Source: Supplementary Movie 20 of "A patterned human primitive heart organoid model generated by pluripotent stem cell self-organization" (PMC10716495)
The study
The authors grow heart organoids from human pluripotent stem cells (iPSC-L1 line unless stated otherwise) in 96-well plates, change the culture medium from day 20 to day 30 to mimic conditions in the womb, and use the organoids to test ondansetron, an anti-nausea drug (5-HT3 receptor antagonist) taken in pregnancy.

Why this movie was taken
It is one of four matching movies of day 30 organoids (untreated, 1, 10 and 100 µM ondansetron). This one is the 100 µM organoid, grown with the EMM2/1 medium strategy. The drug was given from day 9 to day 20 according to the movie legend and Methods, but to day 30 according to the Results, so the end of exposure is unsure. Single panel, live brightfield imaging at 20X; no dye or fluorescent marker, so grey level shows only transmitted light. 137 frames; frame interval, total duration and scale are not given, and no clock or scale bar is described.

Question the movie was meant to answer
Does an organoid exposed to this dose show beating movement, and if so how often and where, and what is its overall shape?

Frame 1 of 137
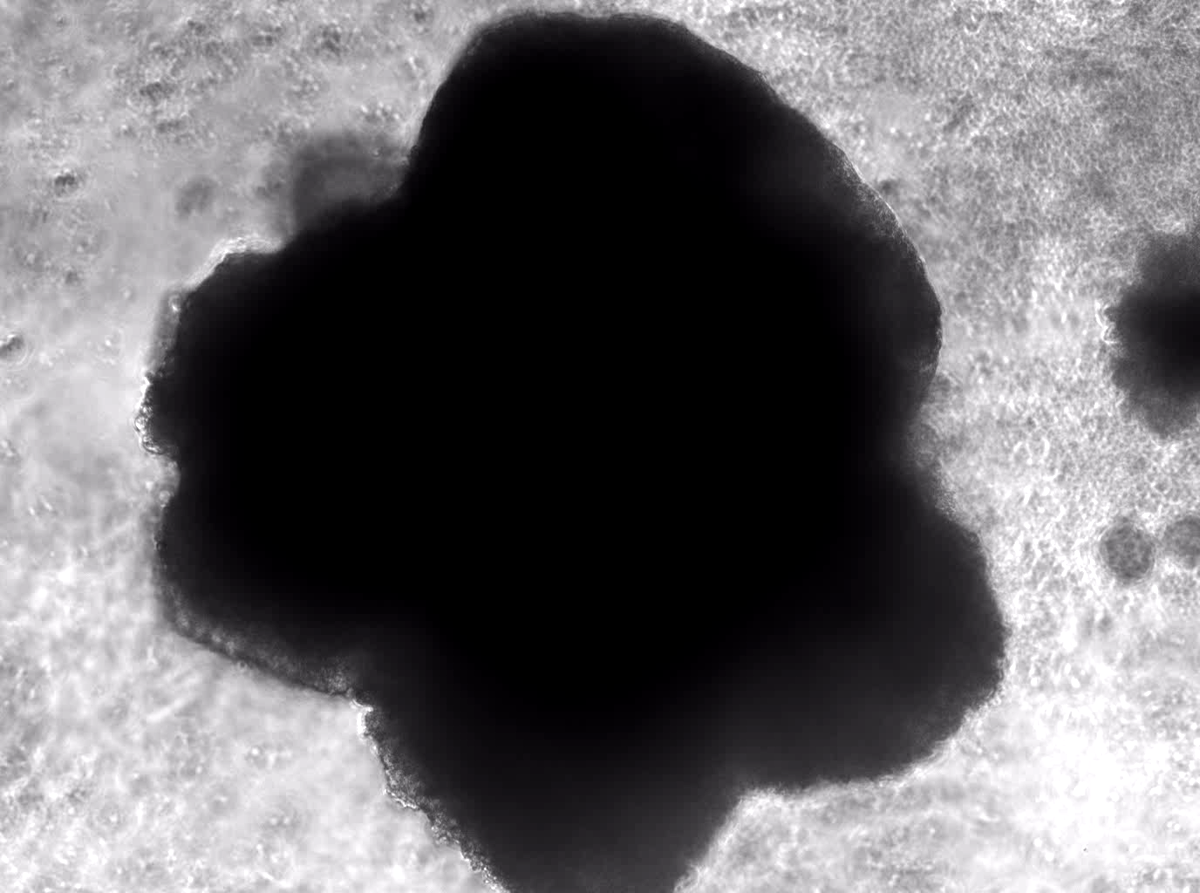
This human heart organoid is a self-assembled tissue grown from pluripotent stem cells. In this kind of organoid, cardiomyocytes typically develop alongside epicardial, endocardial and stromal cells, often around internal chambers. Normally, spontaneously active cardiomyocytes depolarize, gap junctions pass the action potential to their neighbours, and calcium entry and release drive the sarcomeres to shorten. Coupled cells then pull together, so a beat should appear here as repeated displacement of the tissue edge.

The movie asks whether that chain still works after 100 µM ondansetron. Besides blocking 5-HT3 receptors, the drug is known from other work to inhibit hERG potassium channels and slow repolarization, and early exposure could also have altered how the cardiac cells differentiated. Any defect at day 30 could therefore reflect altered development or, if the drug is still present, acute channel block.

The organoid has grown into several broad lobes separated by notches, with one lobe running out of view. Its core blocks nearly all light, so the tissue is thick and any chambers are hidden; the slightly more translucent lobe in the close-up is probably thinner. The margin is mostly continuous, with no wholesale disintegration, and small separate aggregates lie nearby. One frame cannot show whether the organoid is beating or resting.

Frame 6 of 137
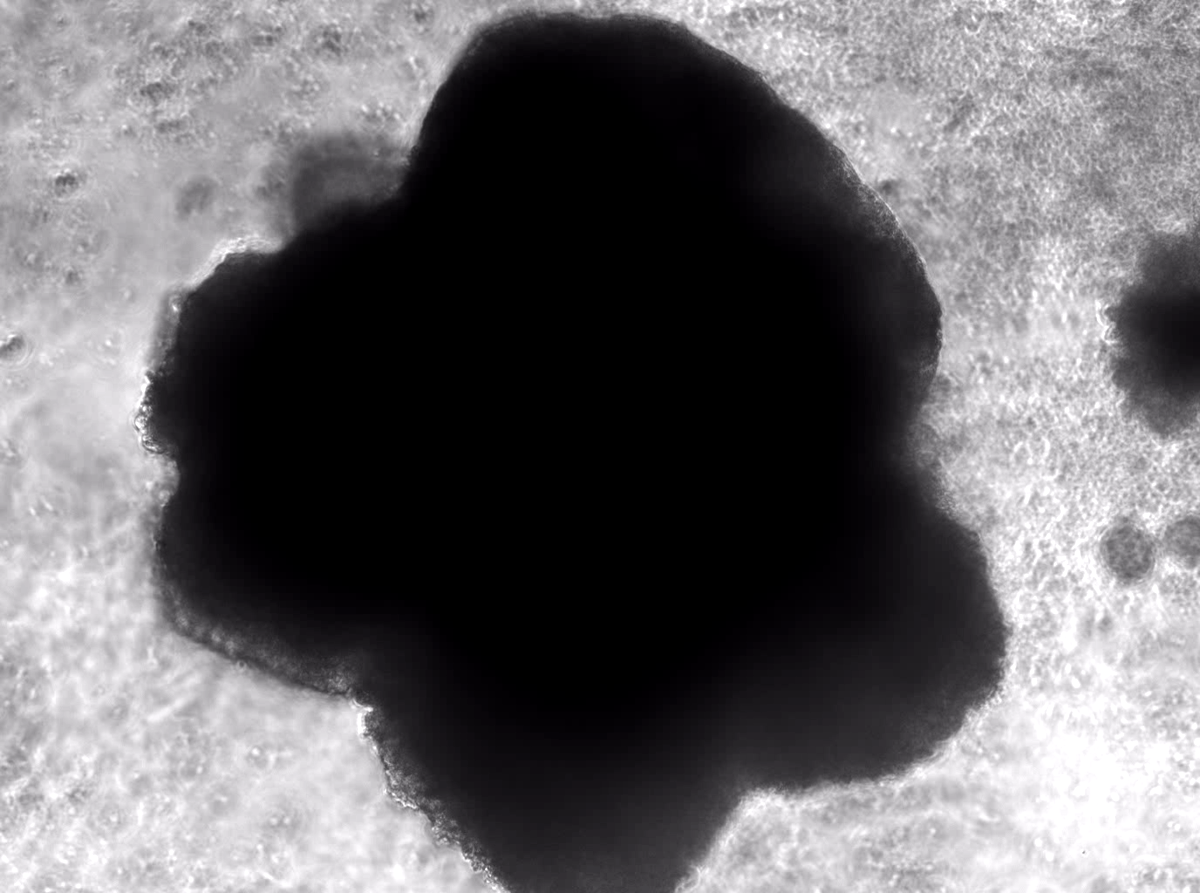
The organoid is already contracting when the recording opens. From frame 1 to frame 2 the studded flank and the paler tissue in the cleft beside it are drawn further toward the body, while the smooth lobe is pushed outward. By frame 3 most of this excursion has recoiled, and only a small remainder is left at frame 6. The whole field drifts slightly at the same time, so the beat shows only as movement of the organoid relative to the material around it. Its largest excursion is about a quarter of a percent of the organoid's width, easily missed by eye.

This tissue therefore contains muscle that is excitable and coupled well enough to move most of the margin together. During the recoil, calcium is probably being pumped back into the sarcoplasmic reticulum and the sarcomeres are lengthening. Because one flank moves in while another moves out, contraction reshapes and shifts the mass rather than simply shrinking it. One beat, with its start unseen, gives neither a rate nor a sign of any drug effect.

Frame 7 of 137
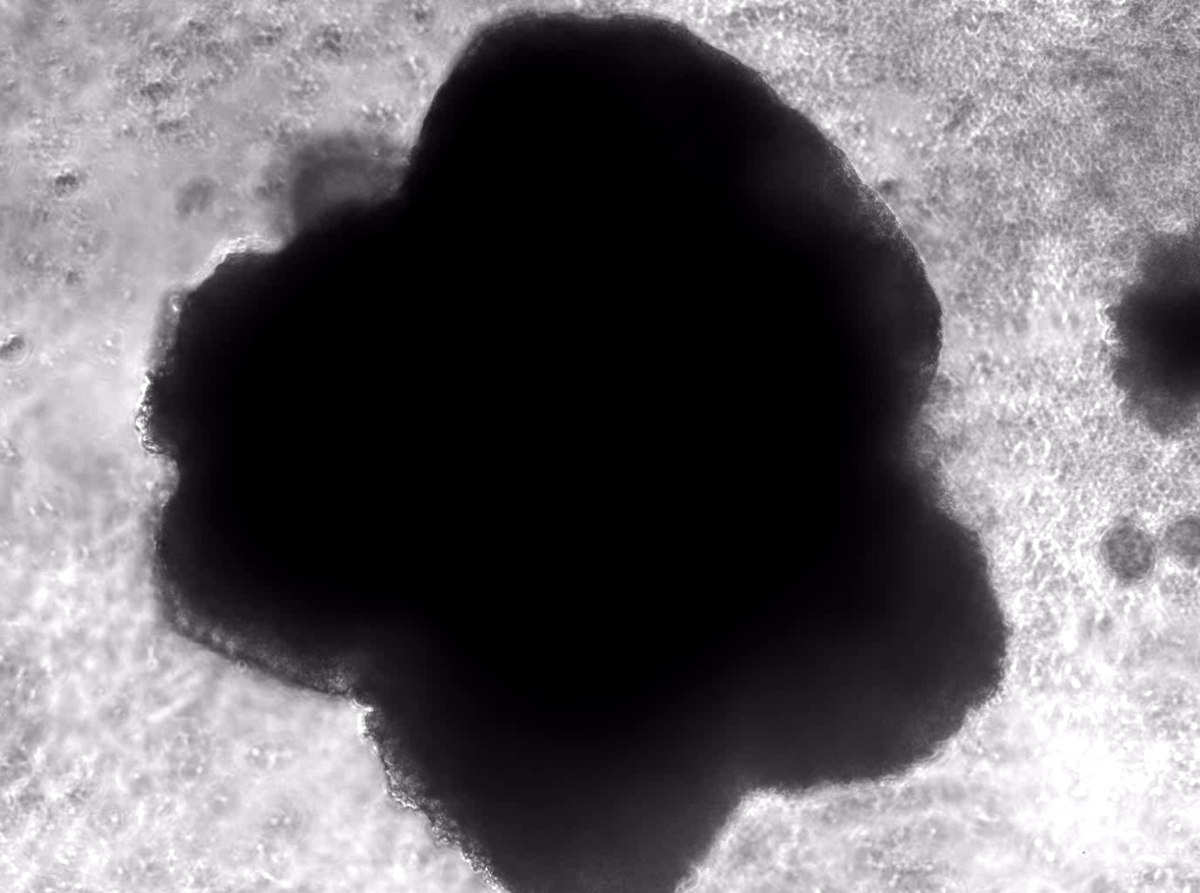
The organoid is finishing its relaxation across this single frame step: its studded flank and lobes lie close to their resting positions, with only a small part of the opening excursion left. Its muscle is entering diastole, with cytosolic calcium probably low again.

The separate aggregate beside it behaves differently. Its margin has begun to shift relative to the fixed material around it, after the organoid's own contraction was over. If this is a twitch, the aggregate contains excitable muscle of its own and fires on its own schedule, since a body merely tugged by the organoid would have moved during the organoid's beat. The whole field is still settling slightly, so a loosely held aggregate drifting into place remains possible until the movement recoils or repeats. The displacement is smaller than the organoid's, and only part of the aggregate is in view.

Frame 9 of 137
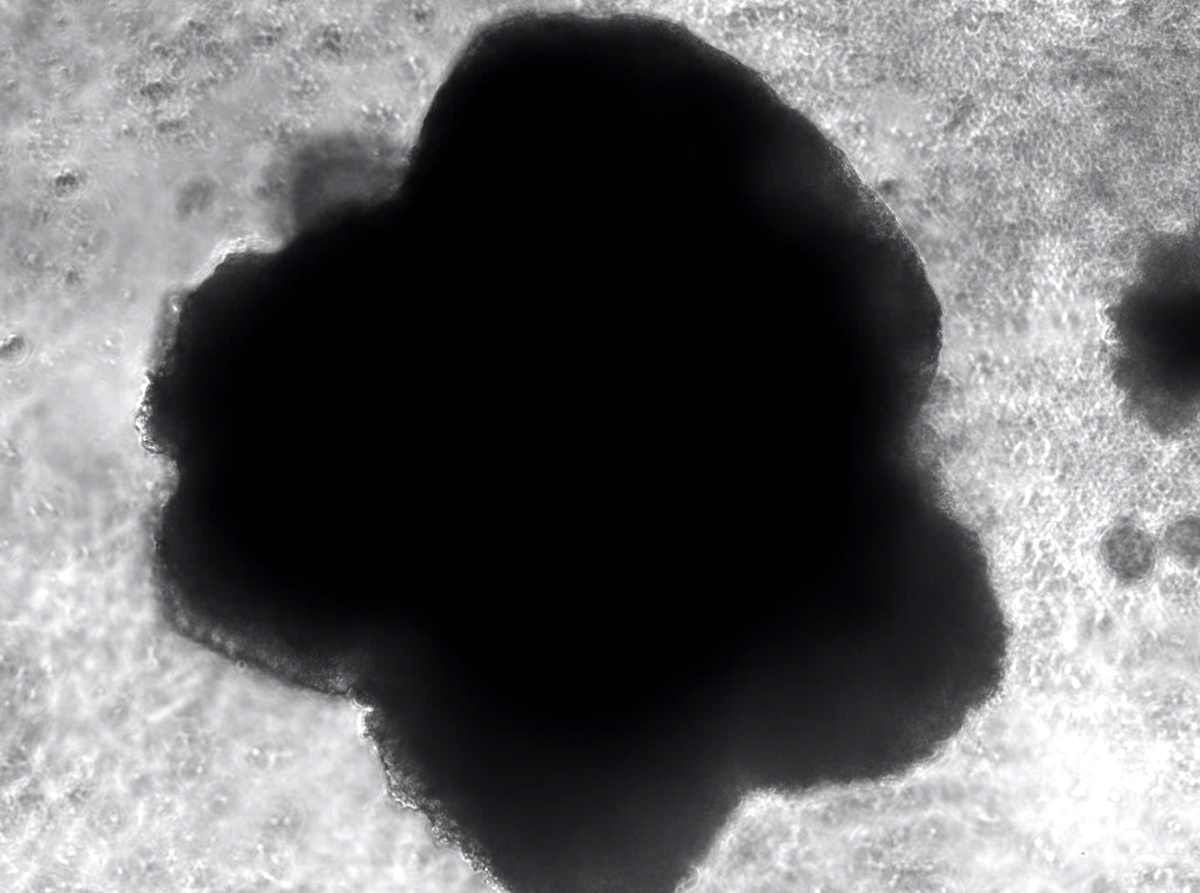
The organoid stays near rest over these two frame steps: the studded flank, the notch and the translucent lobe creep through the last of their recoil without a new pull. Its cardiomyocytes are therefore probably in diastole, with cytosolic calcium low and little cross-bridge force, after the beat that opened the recording.

The neighbouring aggregate reaches the peak of its small displacement at about frames 7 to 8 and has begun to return by frame 9. A shift followed by recoil fits a twitch better than simple drift, so this aggregate probably holds a little beating muscle of its own. The organoid does not move with it, which suggests that no electrical or strong mechanical link joins the two. One such event could still be settling of a loosely held body, and it says nothing about ondansetron.

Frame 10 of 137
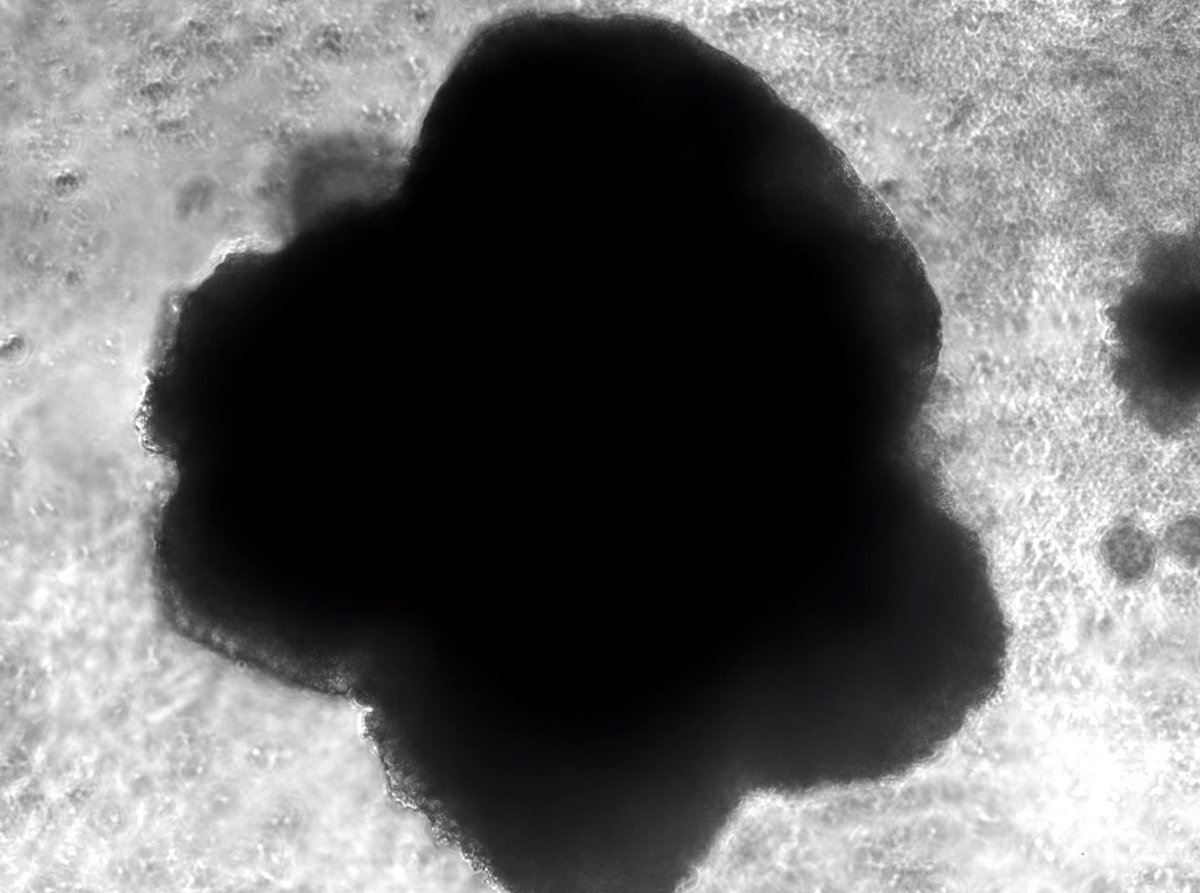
The organoid remains near rest across this one frame step. The cells on the rough flank, the small rounded body on the smoother rim and the notch between the two lobes keep their spacing relative to the surrounding material.

Since this margin moved with the opening contraction, its stillness now means that the muscle is between beats, not that muscle here is absent or too weakly coupled to pull the edge. Pacemaker-like cells are probably depolarizing slowly toward threshold while the rest of the muscle stays relaxed. The neighbouring aggregate meanwhile continues to return from its own small displacement, as relaxing muscle would. How long the organoid's pause will last cannot yet be said.

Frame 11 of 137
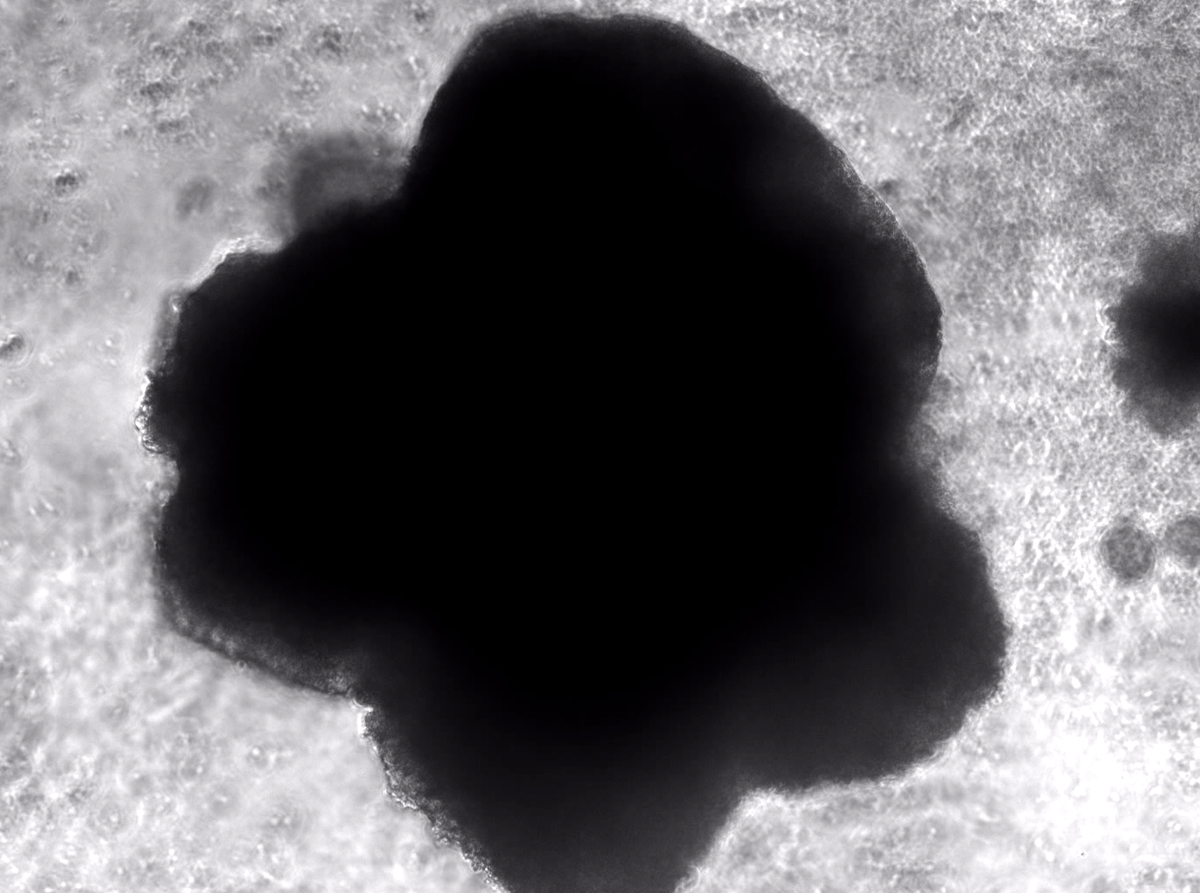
The organoid again shows no new contraction over this single frame step. Along the flank between the rough, cell-studded margin and the notch where two lobes meet, the surface cells, the small rounded body on the smoother rim and the notch itself all keep their positions.

The thin, translucent rim also keeps its width, so neither passive recoil nor fresh shortening is visibly deforming the outer tissue. The muscle that moved this flank at the start is now almost fully relaxed, and the organoid is in the pause between beats. The neighbouring aggregate is still easing back from its own displacement, so its relaxation outlasts this step. The pause so far is only a few frames, too short to suggest slow pacemaking or any effect of ondansetron.

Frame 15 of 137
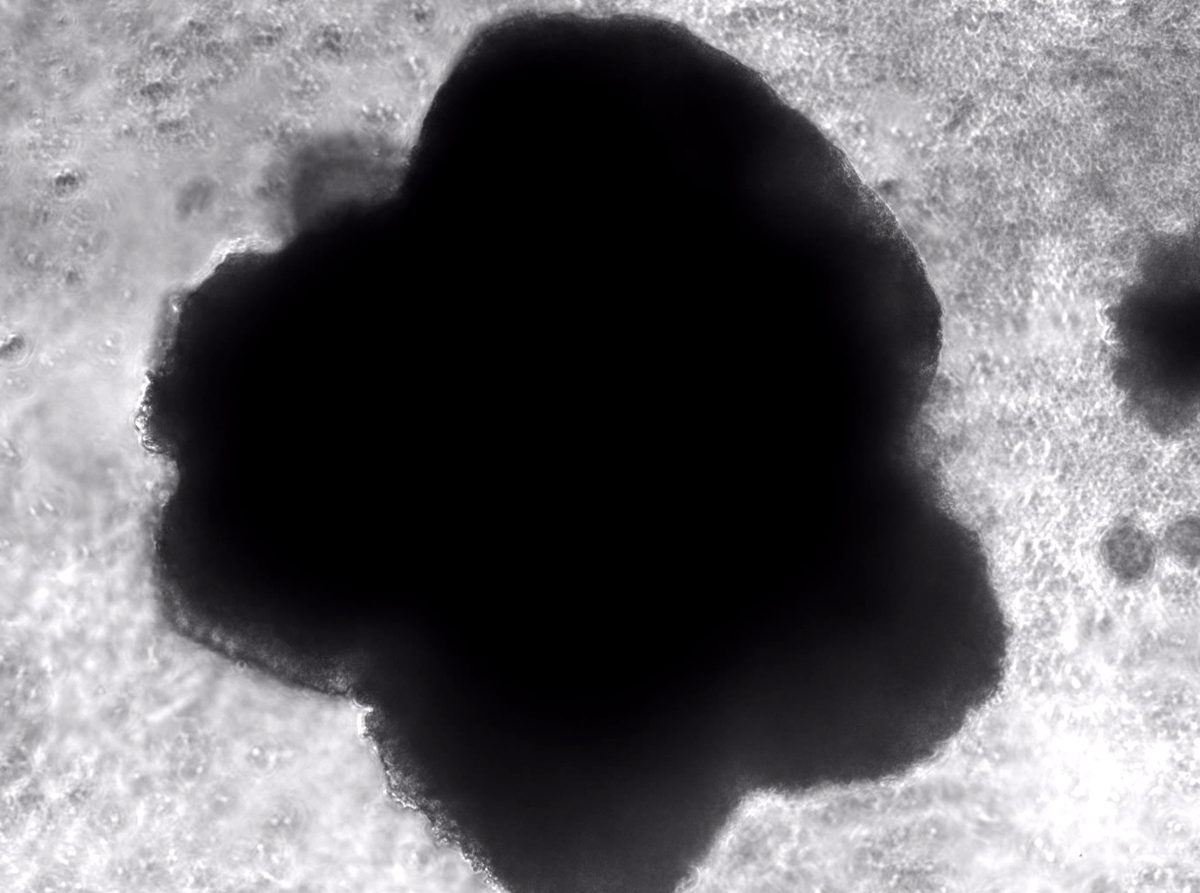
The organoid stays in diastole across these four frame steps, with no twitch in any of the frames between. The studded flank, the notch between the lobes and the small rounded body on the smooth rim hold their places, and so do the opposite lobes. The muscle that contracted at the start of the recording is now relaxed and waiting for the next pacemaker signal.

The organoid also shows no sustained shortening. A lasting contracture, which calcium overload can cause in cardiac muscle, would have kept the studded flank drawn inward after the opening beat; instead that flank returned to a steady resting position. The muscle can therefore both shorten and let go, which implies working calcium removal as well as calcium release. The separate aggregate settles too, and its margin comes nearly to rest.

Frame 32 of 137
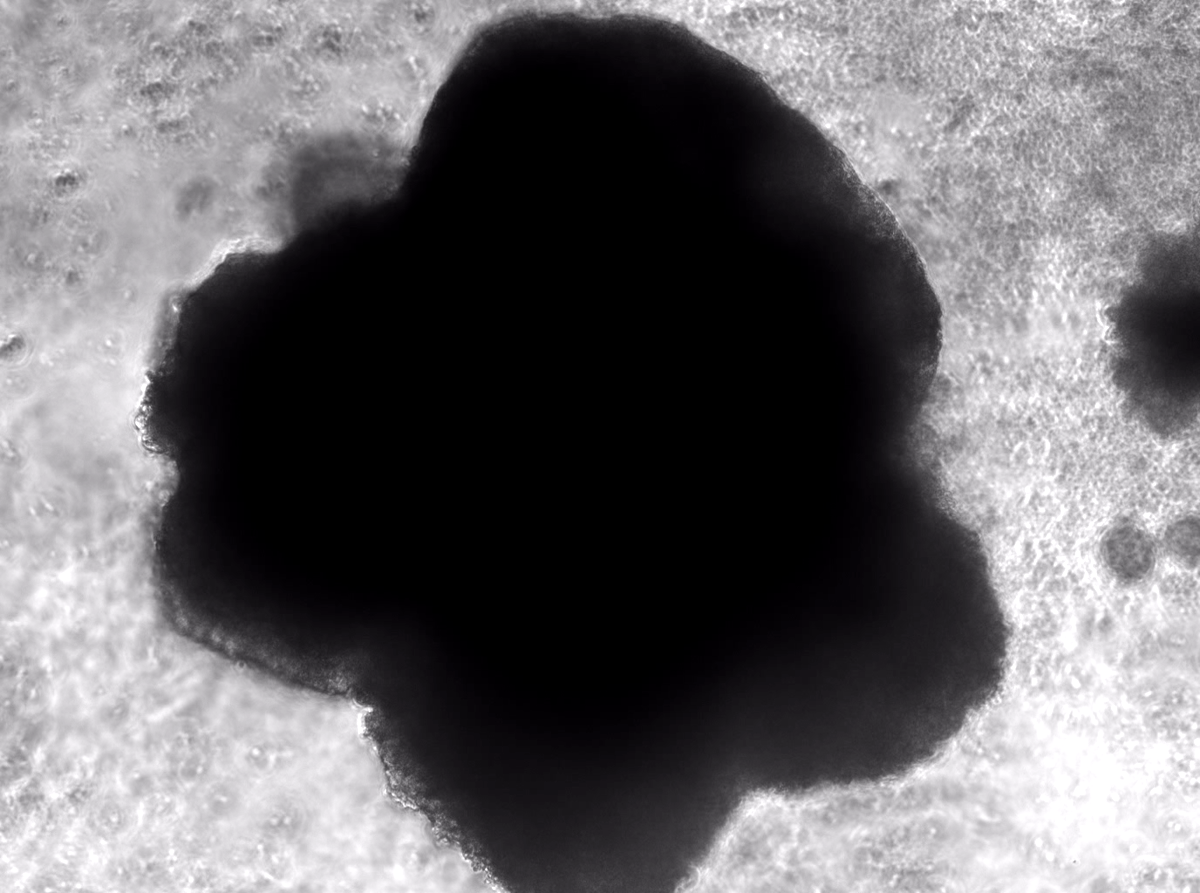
The organoid remains in diastole over these seventeen frame steps. Its lobes keep their outline, and along the flank the studded margin, the translucent rim and the notch stay in register with the surrounding material in every frame, without inward pull or recoil. The separate aggregate also makes no further twitch.

The pause is now far longer than the opening contraction, which was largely over within a few frames. The organoid's muscle thus spends most of its time relaxed, and the step that limits its beating is probably the slow approach of pacemaker-like cells to threshold rather than slow relaxation. Strongly delayed repolarization would be expected to hold the contraction longer, and no such hold is visible, although movement is only an indirect reading of the action potential. The frame interval is unknown, so the pause cannot be turned into a rate, and a link to ondansetron can only be judged against the untreated organoid.

